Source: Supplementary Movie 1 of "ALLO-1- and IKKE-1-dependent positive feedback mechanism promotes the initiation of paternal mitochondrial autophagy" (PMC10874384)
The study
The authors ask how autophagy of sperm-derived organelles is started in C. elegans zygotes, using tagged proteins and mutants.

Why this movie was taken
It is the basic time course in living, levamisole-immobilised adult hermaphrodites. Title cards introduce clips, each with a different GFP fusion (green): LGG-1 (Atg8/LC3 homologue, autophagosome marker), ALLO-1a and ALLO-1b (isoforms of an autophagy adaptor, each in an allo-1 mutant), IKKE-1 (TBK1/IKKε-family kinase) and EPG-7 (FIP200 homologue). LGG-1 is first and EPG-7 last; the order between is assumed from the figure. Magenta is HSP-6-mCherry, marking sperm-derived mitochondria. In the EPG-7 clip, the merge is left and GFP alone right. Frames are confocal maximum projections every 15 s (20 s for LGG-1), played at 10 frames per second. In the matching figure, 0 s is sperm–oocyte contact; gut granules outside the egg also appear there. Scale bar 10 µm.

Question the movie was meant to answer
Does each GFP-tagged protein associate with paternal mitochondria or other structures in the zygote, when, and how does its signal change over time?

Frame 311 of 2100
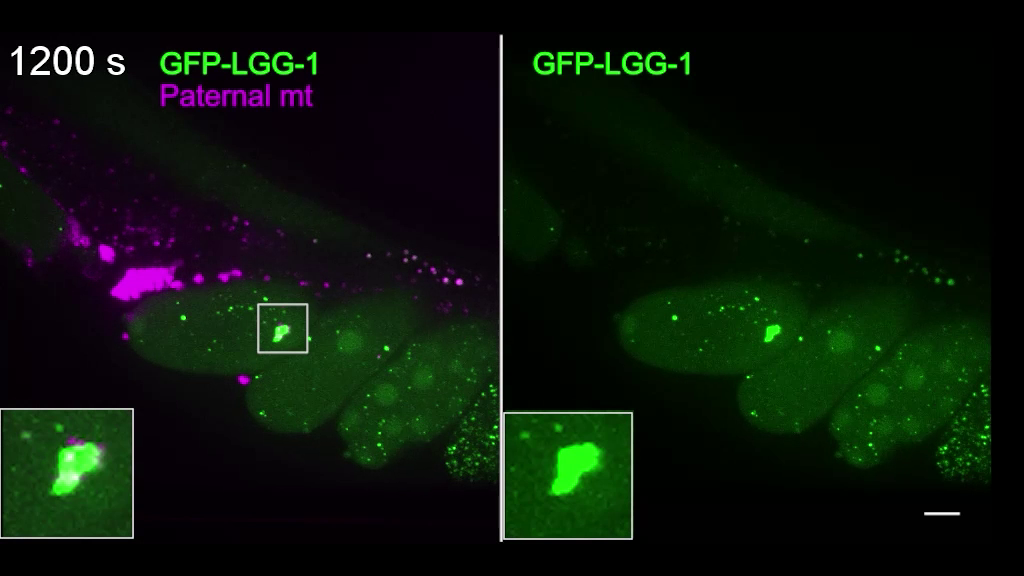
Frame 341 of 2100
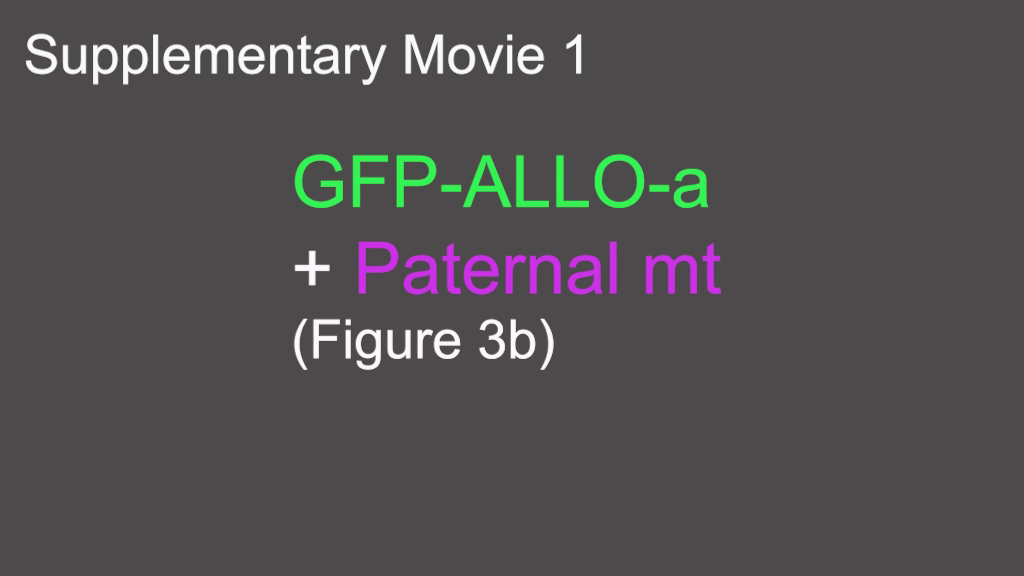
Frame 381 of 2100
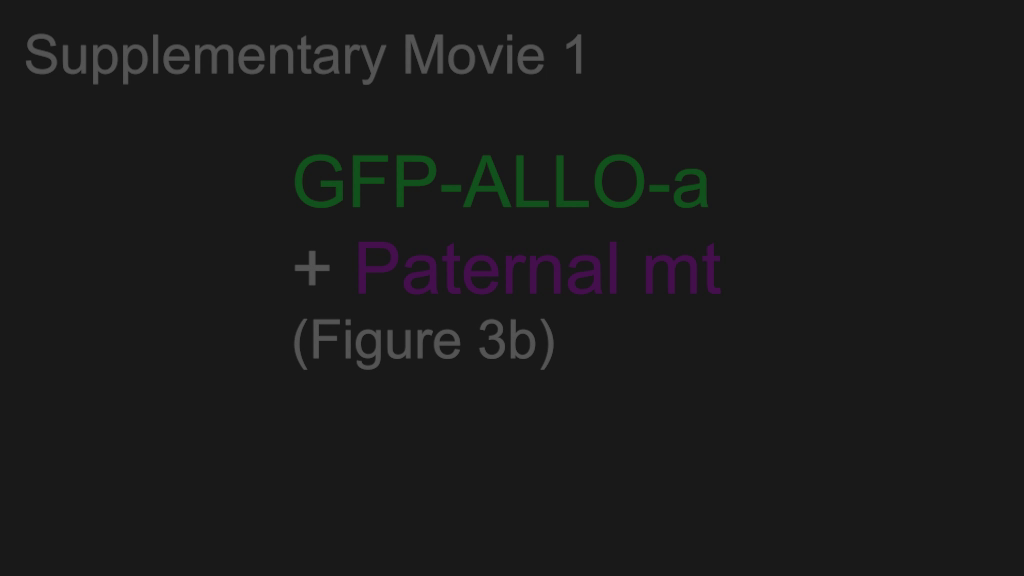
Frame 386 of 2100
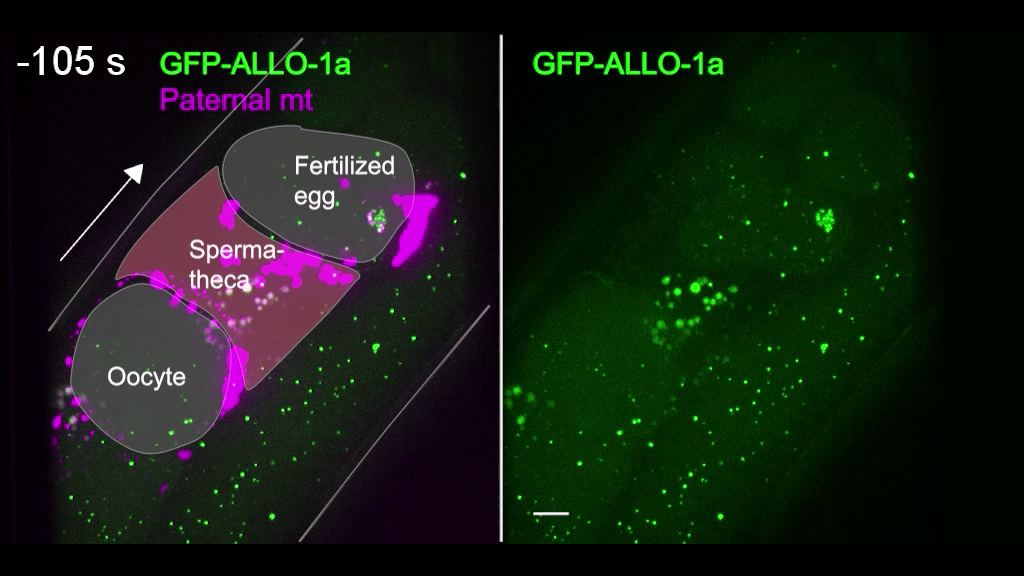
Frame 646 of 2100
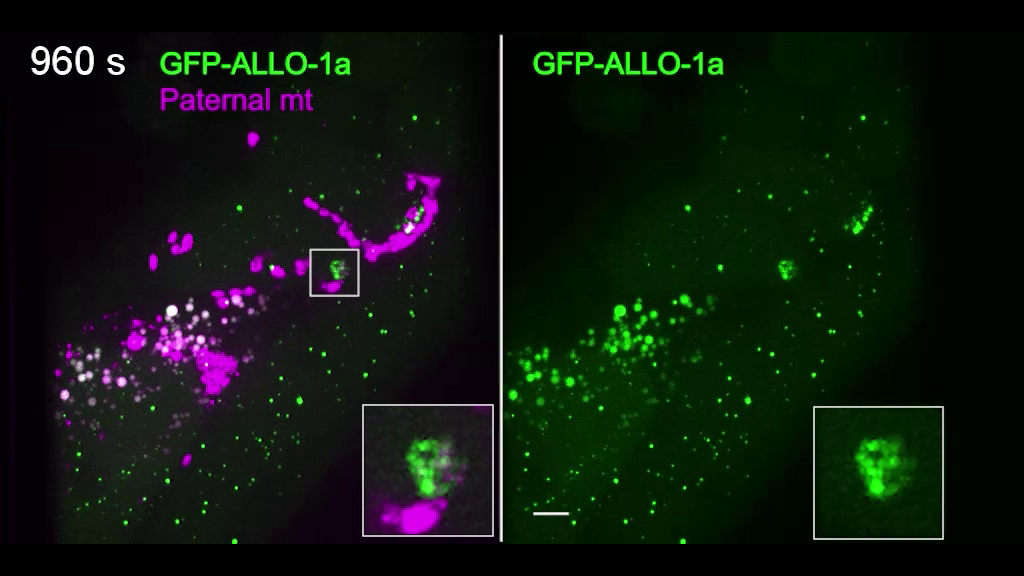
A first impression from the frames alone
Four pathway proteins outline a similar hollow cluster; the unlabelled centre could be sperm chromatin. Frames: ALLO-1a forms a circle at 600 s, IKKE-1 a ring of patches at 360 s, EPG-7 a broken ring at 1230 s, and LGG-1 a faint loop at 1100 s. Each is several micrometres across with a weaker interior, too large to be one ordinary autophagosome. Established knowledge: sperm chromatin and centrioles enter together with the mitochondria and membranous organelles. Inference: the organelles may form a cage around the paternal chromatin, so autophagy would assemble right beside the future male pronucleus without including it. A complete sphere would tend to fill in on maximum projection, so the hole suggests an open ring or incomplete depth coverage.

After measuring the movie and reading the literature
Dark-centred sperm organelle clusters probably surround father's DNA
Disposal proteins coat sperm organelles that are already known to gather around the father's DNA in the new egg; the dark middle seen in some films fits that arrangement, but most of those gaps could also be chance spaces between organelles because no DNA was labelled.

A worm sperm brings DNA, mitochondria and membranous organelles into the egg together. The first reader saw four disposal proteins outlining a hollow cluster and proposed that the middle is the father's DNA.

The limits come first. No movie labels DNA and only projections are given, so the identity of a live gap cannot be tested. Most gaps in this movie are also not beyond chance. ALLO-1a is dimmer in the centre in 19 of 20 decoded frames between 240 and 810 s, and EPG-7 in 6 of 6 at 1080-1230 s. But simulated filled clusters, matched for frame-to-frame correlation, give such runs with p=0.003-0.11 and 0.004-0.40, depending on spot number and depth. IKKE-1 is centre-bright on average (1.24, n=40) and its cited frame scores 1.47. The LGG-1 loop is one faint frame in an unstable clip. The 3D LGG-1 reconstruction looks solid. 'Four proteins outline a similar hollow cluster' is thus too strong.

One clip is convincing: wild-type ALLO-1b in Movie 2, one zygote, with eight consecutive decoded frames at 0.12-0.29 (p at most 0.0005). The other wild-type ALLO-1b clip, in Movie 1, is only weakly hollow (median 0.96, n=43). The ikke-1 mutant clip is too faint to decide.

The DNA explanation is still the best, because fixed zygotes show where the DNA is. Fig. 1a draws the organelles around a labelled paternal nucleus. Supplementary Fig. 3b shows a DAPI spot in or beside a loop of paternal mitochondria and ALLO-1b; in 3c,d the sperm DNA lies near the centre of the ALLO-1a cluster by eye-read coordinates. These are single published panels. Supplementary Fig. 3e,f show no ring, and later pronuclear-stage panels show organelles beside or away from the DNA. Independent papers describe the mitochondrial cloud around sperm DNA, with a DNA-containing ER ring inside it, and organelles round the DNA until it decondenses.

The structure is not one giant autophagosome: it consists of separate patches, and LGG-1 and ALLO-1b shells enclose single mitochondria.

What is seen is an intermittent gap in clusters of coated organelles. That it is DNA is inferred, and that autophagy is actively kept away from chromatin is unsupported. The geometry is known and drawn by the authors; what remains new is a lasting dark core in one live zygote, which Fig. 4c does not display. A histone marker with ALLO-1b in full z-stacks would settle it. Interest is low.

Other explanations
1. Chance gaps among discrete organelles as sole cause: about 0.35 for ALLO-1a, ALLO-1b and EPG-7 in Movie 1, about 0.65 for IKKE-1 and LGG-1, under 0.1 for the Movie 2 wild-type late ring. For: filled random clusters give similar frame fractions, and runs with p up to 0.11 (ALLO-1a) and 0.40 (EPG-7). Against: Movie 2 run, p at most 0.0005; dense full-depth clusters (50 spots) p=0.003-0.004.
2. Incomplete depth, drift or projection as contributor: about 0.7. For: z-steps of 1-1.5 um, fading and loss of clusters, more gaps in slabs. As sole cause it merges with rival 1.
3. One giant autophagosome: under 0.03. Separate patches from early times; small LGG-1 shells round single mitochondria.
4. Display saturation making the hole: under 0.05; it hides gaps (LGG-1, late IKKE-1); ALLO-1a and EPG-7 are barely saturated.
5. Another unlabelled sperm component, such as centrioles, at the centre: about 0.1; not testable here.

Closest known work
Nearest: PMC11288632 (opened in passages). Same: in C. elegans meiosis paternal mitochondria form a discrete cloud around paternal DNA (n=34), with an ER ring containing DAPI inside it (n=10 live, 10 fixed); it says both mitochondria and MOs stay in a tight cloud around sperm DNA. Differs: no ALLO-1, IKKE-1, EPG-7. Left as new: only the duration of a dark core in live adaptor signal, firm in 1 zygote and without DNA.
PMC3937010 (opened in passages): mitochondria and ubiquitinated MOs surround sperm DNA until decondensation, then disperse; other markers.
PMC8290264 (opened in passages): mitochondrial cloud around paternal DNA; no autophagy proteins.
PMC13276154 (opened in passages): BCAS-3/PHAF-1 on paternal mitochondria, cup or ring structures; no DNA cage in passages read.
PMC10338037 (opened in passages): LGG-1 in allophagy; not this geometry.

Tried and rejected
My first version called the ALLO-1a and EPG-7 runs hard to get by chance; the correlation-matched null did not support that, so it is withdrawn. The claim that ikke-1 rings show independence from accumulation is also withdrawn as a measured result: 42% of frames below 0.8 (n=24) is no more than chance and the signal is faint. The interpretation was lowered from supported to partly supported. Positive control for the metric: thin shells in slabs score 0.01-0.03 at 30-50 spots (0.93 at 15), so the metric can find a hollow cluster but is weak for sparse ones. The claim that a complete sphere must fill in on projection is only partly right: thin full shells score 0.75-0.89, thicker ones 0.94-1.08. LGG-1 numbers are not relied on. The first script failed and was corrected. DAPI positions in Supplementary Fig. 3c,d are eye-read.

